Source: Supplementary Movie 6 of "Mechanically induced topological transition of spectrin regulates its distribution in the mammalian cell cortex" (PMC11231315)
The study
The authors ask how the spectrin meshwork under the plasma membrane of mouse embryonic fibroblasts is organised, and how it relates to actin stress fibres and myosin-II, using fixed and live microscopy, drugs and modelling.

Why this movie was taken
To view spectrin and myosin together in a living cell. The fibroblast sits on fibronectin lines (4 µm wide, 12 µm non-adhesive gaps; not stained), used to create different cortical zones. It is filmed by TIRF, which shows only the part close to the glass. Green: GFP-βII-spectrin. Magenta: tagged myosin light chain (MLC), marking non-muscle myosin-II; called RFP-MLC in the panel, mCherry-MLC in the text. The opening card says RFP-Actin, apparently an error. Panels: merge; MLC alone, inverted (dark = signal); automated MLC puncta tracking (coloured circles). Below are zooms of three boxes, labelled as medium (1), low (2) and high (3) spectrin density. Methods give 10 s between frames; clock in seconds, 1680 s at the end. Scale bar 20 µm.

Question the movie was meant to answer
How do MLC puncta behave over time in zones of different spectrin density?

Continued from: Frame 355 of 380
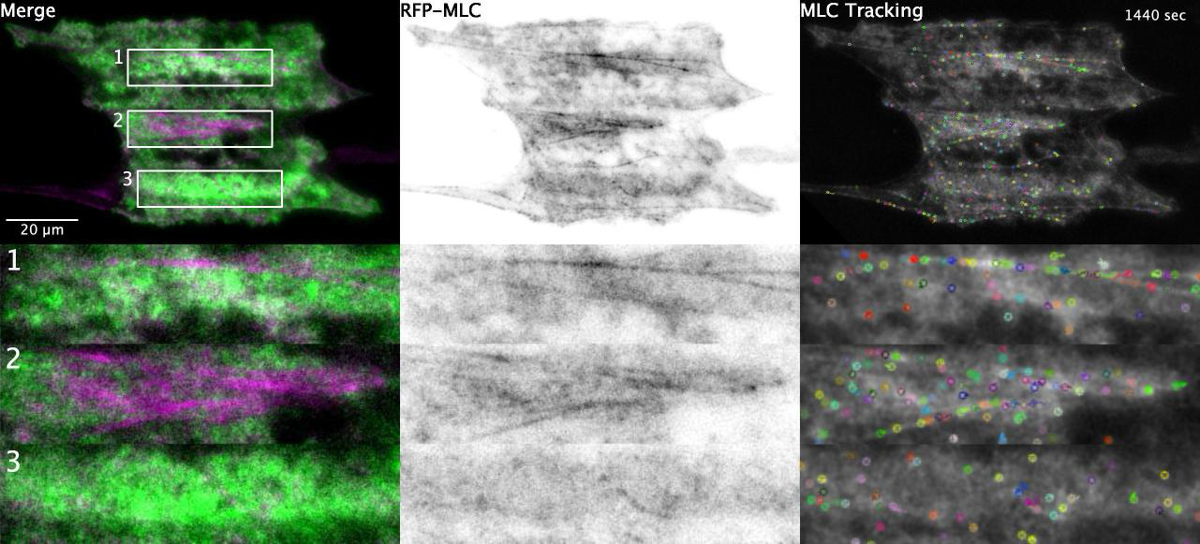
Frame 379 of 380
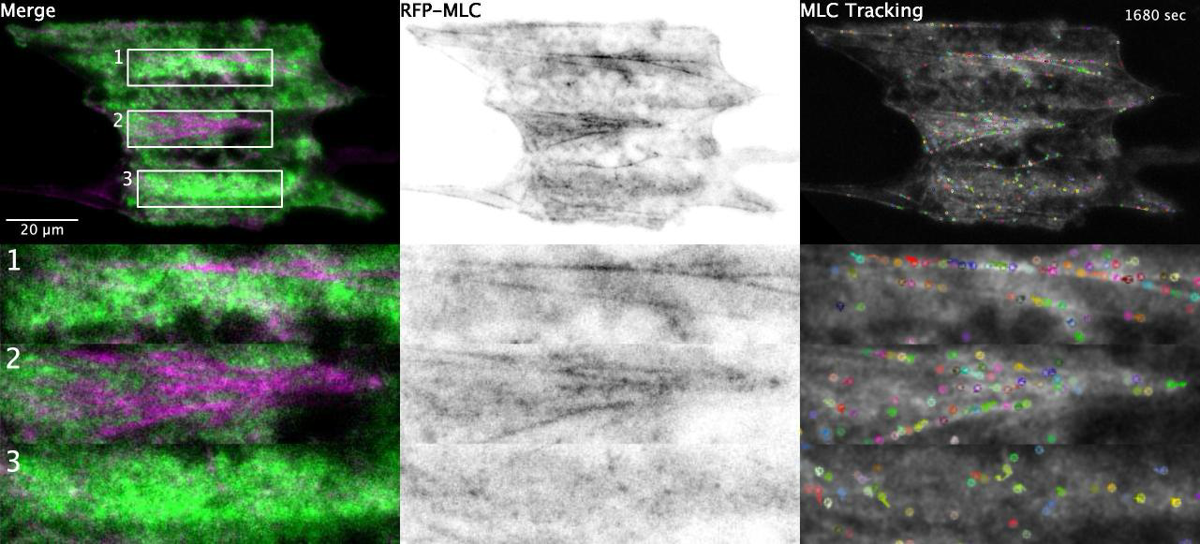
Over the last four minutes, stress fibres keep long-lived myosin, and dense spectrin cortex now keeps some too. On the medium zone's flanking fibre, several tracks survive from about 1310–1350 s to 1670–1680 s with displacements of 2 µm or less. The punctum at the low-spectrin array's convergence point has now lasted about nine minutes, creeping about 1 µm, so lasting actin bundles probably anchor these assemblies even as filaments exchange. In the medium zone's spectrin-poor strip a few puncta lie along the oblique MLC streak, a line rather than the crowd of the earlier pulse.

The high-spectrin band keeps scattered puncta, but about eight of them at 1680 s are already two minutes old, against one at 480 s; the longest began near 1320 s. Their paths are short and follow no shared axis, unlike those on fibres. Dense spectrin cortex can therefore retain myosin locally, and did so more as the recording went on, although weak signal leaves the size of the change uncertain.

Overall, this cell shows aligned, persistent myosin on fibres, recurrent clusters in mixed cortex and disordered puncta in dense spectrin. Whether spectrin causes this, or both networks follow actin architecture, needs perturbation; lifetimes need tracks pooled over many cells.

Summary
Beneath the fibroblast's membrane, the βII-spectrin meshwork and myosin-II share the cortex unevenly. Spectrin crosslinks short actin filaments, while myosin filaments pull on longer actin, probably stress fibres here. From 0 s the zones differ: MLC forms a converging fibre array where spectrin is low, spectrin dominates a band with weak MLC, and the medium zone mixes both. Both signals dim between zones, so height above the glass contributes, but it cannot explain why their ratio reverses between gaps or why spectrin is low on individual fibres.

The low-spectrin array thinned to two main bundles by 480 s, concentrated myosin along one flank by 960 s, and spread over several fibres by 1680 s. In the medium zone a flanking fibre persisted while MLC clusters recurred at one site near 400 and 800 s and from 1000 to 1360 s. The dense band kept its overall density and gained only a brief curved MLC string (about 1360–1460 s) and scattered puncta; beyond its boxed part, one end lost both proteins by 1520 s. MLC dimmed by about 37% across the cell, probably partly by bleaching, while spectrin hardly changed. The fibres and the bias between the networks outlasted these changes.

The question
Partly answered. In low-spectrin cortex, MLC puncta are crowded, aligned along fibres and move mainly along them; about 9% of tracks last two minutes or more. In medium cortex, about 13% do so on the flanking fibre and 5% off it, where clusters form, spread and disperse. In high-spectrin cortex, puncta are fewer, and their short paths have no preferred direction; about 3% last two minutes, rising from 2% early to 8% late, when some hold for four to six minutes. Alignment separates the zones throughout; lifetime separates them early but less so at the end. These values come from re-linked track marks in one cell, so crowding and weak signal limit them, and co-imaging cannot show that spectrin causes the difference.

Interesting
First, the medium zone's largest pulse spread from beside a spectrin patch into the spectrin-poor strip (1000–1360 s). Spectrin there rose briefly before MLC peaked, the patch loosened, and an oblique MLC streak remained to 1680 s. Myosin pulses build cortical stress fibres in other cells (PMC7877910) and may do so here. The spread is fairly sure, the fibre origin a guess. Test: image actin and an active-RhoA sensor with both proteins at shorter intervals, then activate RhoA locally.

Second, βII-spectrin streaks in the low-spectrin array run between MLC fibres at all times, as where spectrin fills gaps between actin cables (PMC7547731). Dense bundles may exclude it, or leave too few short actin filaments. The placement is fairly sure, the cause is not. Test: super-resolution imaging with actin, and an actin-binding-deficient spectrin.

Third, MLC puncta line concave free edges, where spectrin is scarce (0 and 480 s). These may be contractile arcs; actin-rich curved edges lacking spectrin are known in these cells (PMC7547731). The rim is clear, its tension inferred. Test: laser-cut the arc and measure recoil, then see whether spectrin enters.

